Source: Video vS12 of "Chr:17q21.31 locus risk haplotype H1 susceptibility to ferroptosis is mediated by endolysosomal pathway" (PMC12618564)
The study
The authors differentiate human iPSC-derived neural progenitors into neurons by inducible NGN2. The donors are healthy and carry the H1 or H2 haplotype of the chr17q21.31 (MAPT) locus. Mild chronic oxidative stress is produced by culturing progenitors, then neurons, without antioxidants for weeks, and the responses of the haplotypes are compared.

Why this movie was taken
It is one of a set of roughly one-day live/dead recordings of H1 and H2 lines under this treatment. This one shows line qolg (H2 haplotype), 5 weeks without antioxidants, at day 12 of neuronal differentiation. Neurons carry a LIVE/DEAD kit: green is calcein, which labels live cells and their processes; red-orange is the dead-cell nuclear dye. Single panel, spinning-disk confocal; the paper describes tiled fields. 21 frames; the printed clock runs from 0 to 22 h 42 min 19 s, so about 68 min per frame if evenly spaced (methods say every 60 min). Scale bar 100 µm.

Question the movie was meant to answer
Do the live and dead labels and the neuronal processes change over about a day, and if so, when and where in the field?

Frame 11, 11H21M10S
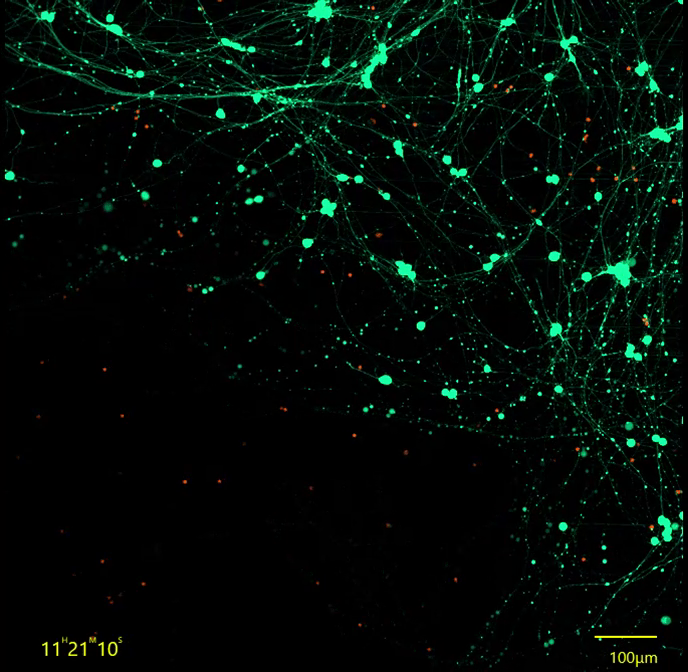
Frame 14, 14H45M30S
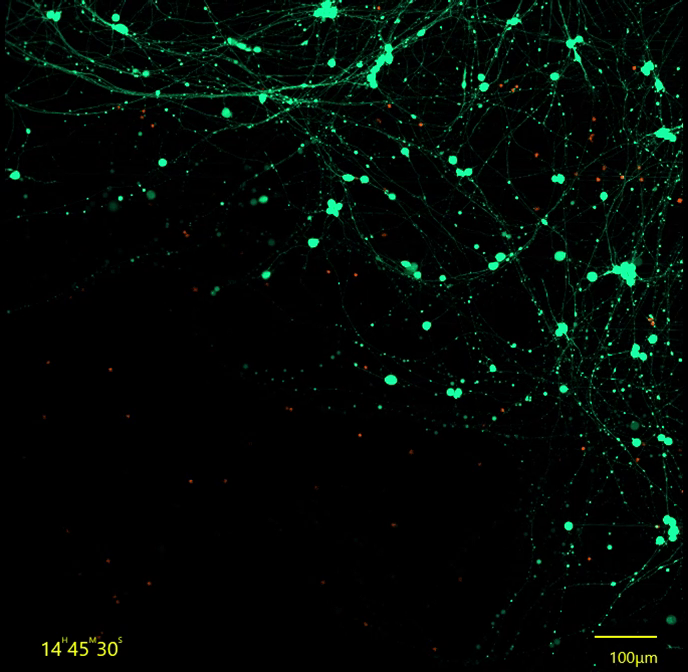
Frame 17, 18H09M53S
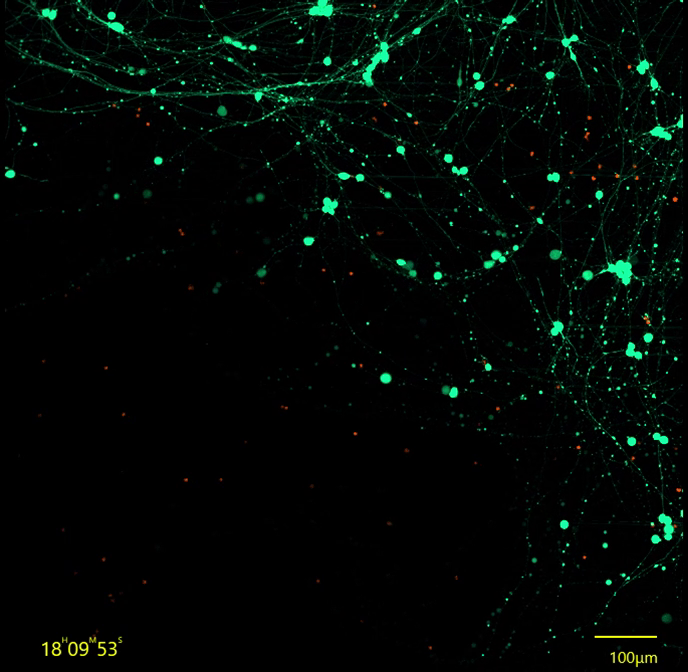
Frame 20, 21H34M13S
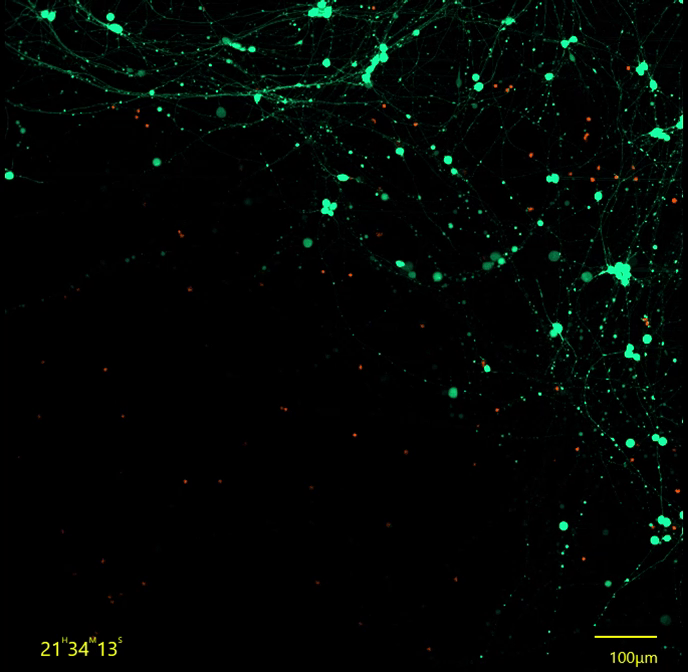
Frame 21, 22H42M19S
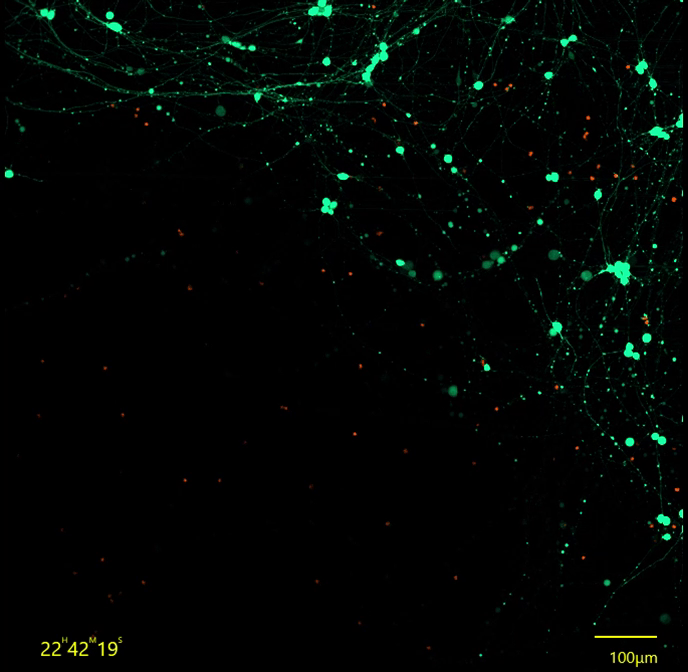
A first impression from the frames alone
Slow dimmers share one tract, so the tempo of failure may depend on connection. Seen: the tract clump dims first (about 13.6 h). Rounded somata farther along follow at about 17-20 h, including the one tethered to the large clump, and the bead-derived swelling dims late. Most remain as dim spheres at the end. Solitary somata away from this tract more often vanish from full brightness in one interval. Inference: tract-linked cells share a failure mode, through a common damaged bundle, shared input or excitotoxic coupling. The order is not a clean wave, because the swelling next to the clump dims late, and a local focus or height difference could also group them.

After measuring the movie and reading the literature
Slow fading of neurons is not tract-specific
Five neurons in one small area fade slowly while staying as sharp round spheres, but at least six others elsewhere in the field, and 100 cells in five other recordings, fade the same way, so a shared nerve-fibre bundle has not been shown to set the pace.

No test here measures which neurons are connected, so the proposed cause is untested; z-stacks, tract cutting and receptor block cannot be done on this file.

The fading itself is real. In the region the reader named, five somata lose calcein over hours: a clump cell from about frame 14, the others from frames 16-18, and a bead-derived swelling last. They stay sharp while they dim: in all six spheres measured, three here and three elsewhere, the edge is far narrower than in the same sphere blurred, and one sphere loses 46% of its integrated signal while widening slightly. They lose dye in place and do not rise out of focus. Of 59 tracked somata, 31 show no lasting loss, so field-wide bleaching does not explain it.

'One tract' is not what the early frames show. Three of the five cells lie on the curved bundle; one sits on another fibre and one on the large clump's own process. Another clump cell stays bright and a small tract soma falls only to about half.

The contrast with cells elsewhere is partly real, and this counts against my reading. With strict classes the region has 5 slow and no abrupt losses, counting two clump cells placed by hand; elsewhere there are 6 slow and 8 abrupt. That gives a one-sided p of 0.040, or two-sided 0.21 without the hand-placed cells, on a region picked because it was slow. A looser classification gave 18 slow and 6 abrupt elsewhere, but it admitted doubtful cells.

Tests that do not choose a region are negative. Slow cells are not grouped among neighbours in the main movie (p=0.41 strict, 0.19 loose) or in any of five other live/dead movies. The power check covers a compact group of seven, not a thin line of five cells. Slow fading is common: 109 of 160 strictly classified losses over six movies. In 31 of those 109 it ends in a sudden loss, so for some cells slow and sudden are successive stages. Onset times are slightly closer among neighbours in three of six movies, only from an early starting frame and uncorrected.

The source paper describes wave-like spread and rounded, swollen bodies, not fading tempo; its Fig. S1 image could not be opened. Ferroptosis work in other cells reports dye loss with variable kinetics. Whether these neurons die by ferroptosis is not shown by this movie. What remains is a per-cell description of slow and abrupt dye loss in these neurons, and a weak, post hoc regional contrast.

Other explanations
1) A shared tract sets tempo. For: 5/0 v 6/8 strict, one-sided p=0.040 including hand-placed cells. Against: only 3 of the 5 are on the tract; region chosen after the fact; p=0.21 without hand-placed cells; the neighbour test is negative in 6 of 6 movies. About 7%.
2) Local microenvironment or cell density groups the slow cells without a tract. For: same 5/0 v 6/8. Against: same negative neighbour tests. Not separable from 1 here. About 15%.
3) Local synchrony of onset (the authors' wave). Neighbours' onsets are closer than chance in 3 of 6 movies from an early frame (main p=0.043, vS10 0.031, vS09 0.020), uncorrected; from frame 8, 0 of 6 reach 0.05 (main 0.12, vS10 0.08, vS09 0.15, vS13 0.24, vS11 0.51, vS14 0.57). Concerns onset, not tempo; may add to any reading.
4) Lifting out of focus: sharp edges in 6 of 6 spheres. Below 3%.
5) Bleaching or dye wash-out alone: 31 of 59 somata hold their level, though saturation can hide slow loss and delay apparent onset. Below 5%.
6) Some abrupt losses are detachment: only 18 of 51 strict abrupt losses over six movies (2 of 8 in main) leave red nuclear signal. Whether the rest detached is untested.

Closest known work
PMC8167089 (passages read) is nearest for the dimming: ferroptotic cells round, swell and lose Fluo-4 dye on final membrane disruption 'with different kinetics and extension'; nanopores precede bursting. It differs in cell type (fibroblast and cancer lines) and dye. 
PMC11947162 (passages read) is nearest for connection: ferroptosis spreads through membrane contact with distance dependence in HeLa cells; not axons, not tempo.
PMC12618564 (source, passages read): wave-like spread, rounded swollen bodies; no tempo.
PMC10657445 (passages read): swelling precedes NINJ1-dependent permeabilisation in ferroptosis.
PMC12477418 (passages read): antioxidant omission in iPSC neurons, neurite length.
PMC11639682 (abstract opening only): ferroptotic trigger waves. PMC6072786, PMC4193981 (abstract openings only): degeneration along connected neuronal networks.
Left as new: only a per-cell description of slow against abrupt calcein loss in these neurons; the tract link is not established.

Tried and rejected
Defocus, drift, whole-field bleaching and duplicated frames rejected. Class clustering (loose and strict), onset clustering, planar front (main R2=0.19 p=0.08; vS13 0.10 p=0.28; vS14 0.08 p=0.25; vS09 0.40 p=0.001) and rate comparison run. Results against my reading: strict classes elsewhere lean abrupt (8 of 14); region contrast one-sided p=0.040 with hand-placed clump cells; three early-frame onset tests below 0.05. My first version leaned on 21 slow v 6 abrupt, which included weak, plateau and mis-scored cells; the strict count is 9 v 8, with 5 weak and 6 unclear. The power check planted a compact group of seven fast cells and was found in 200 of 200 trials; it does not show power for a thread-shaped or five-cell effect. The automatic detector merges the clump, so its cells were placed by hand. Tracks near the display's saturation and near the movie's end are uncertain.

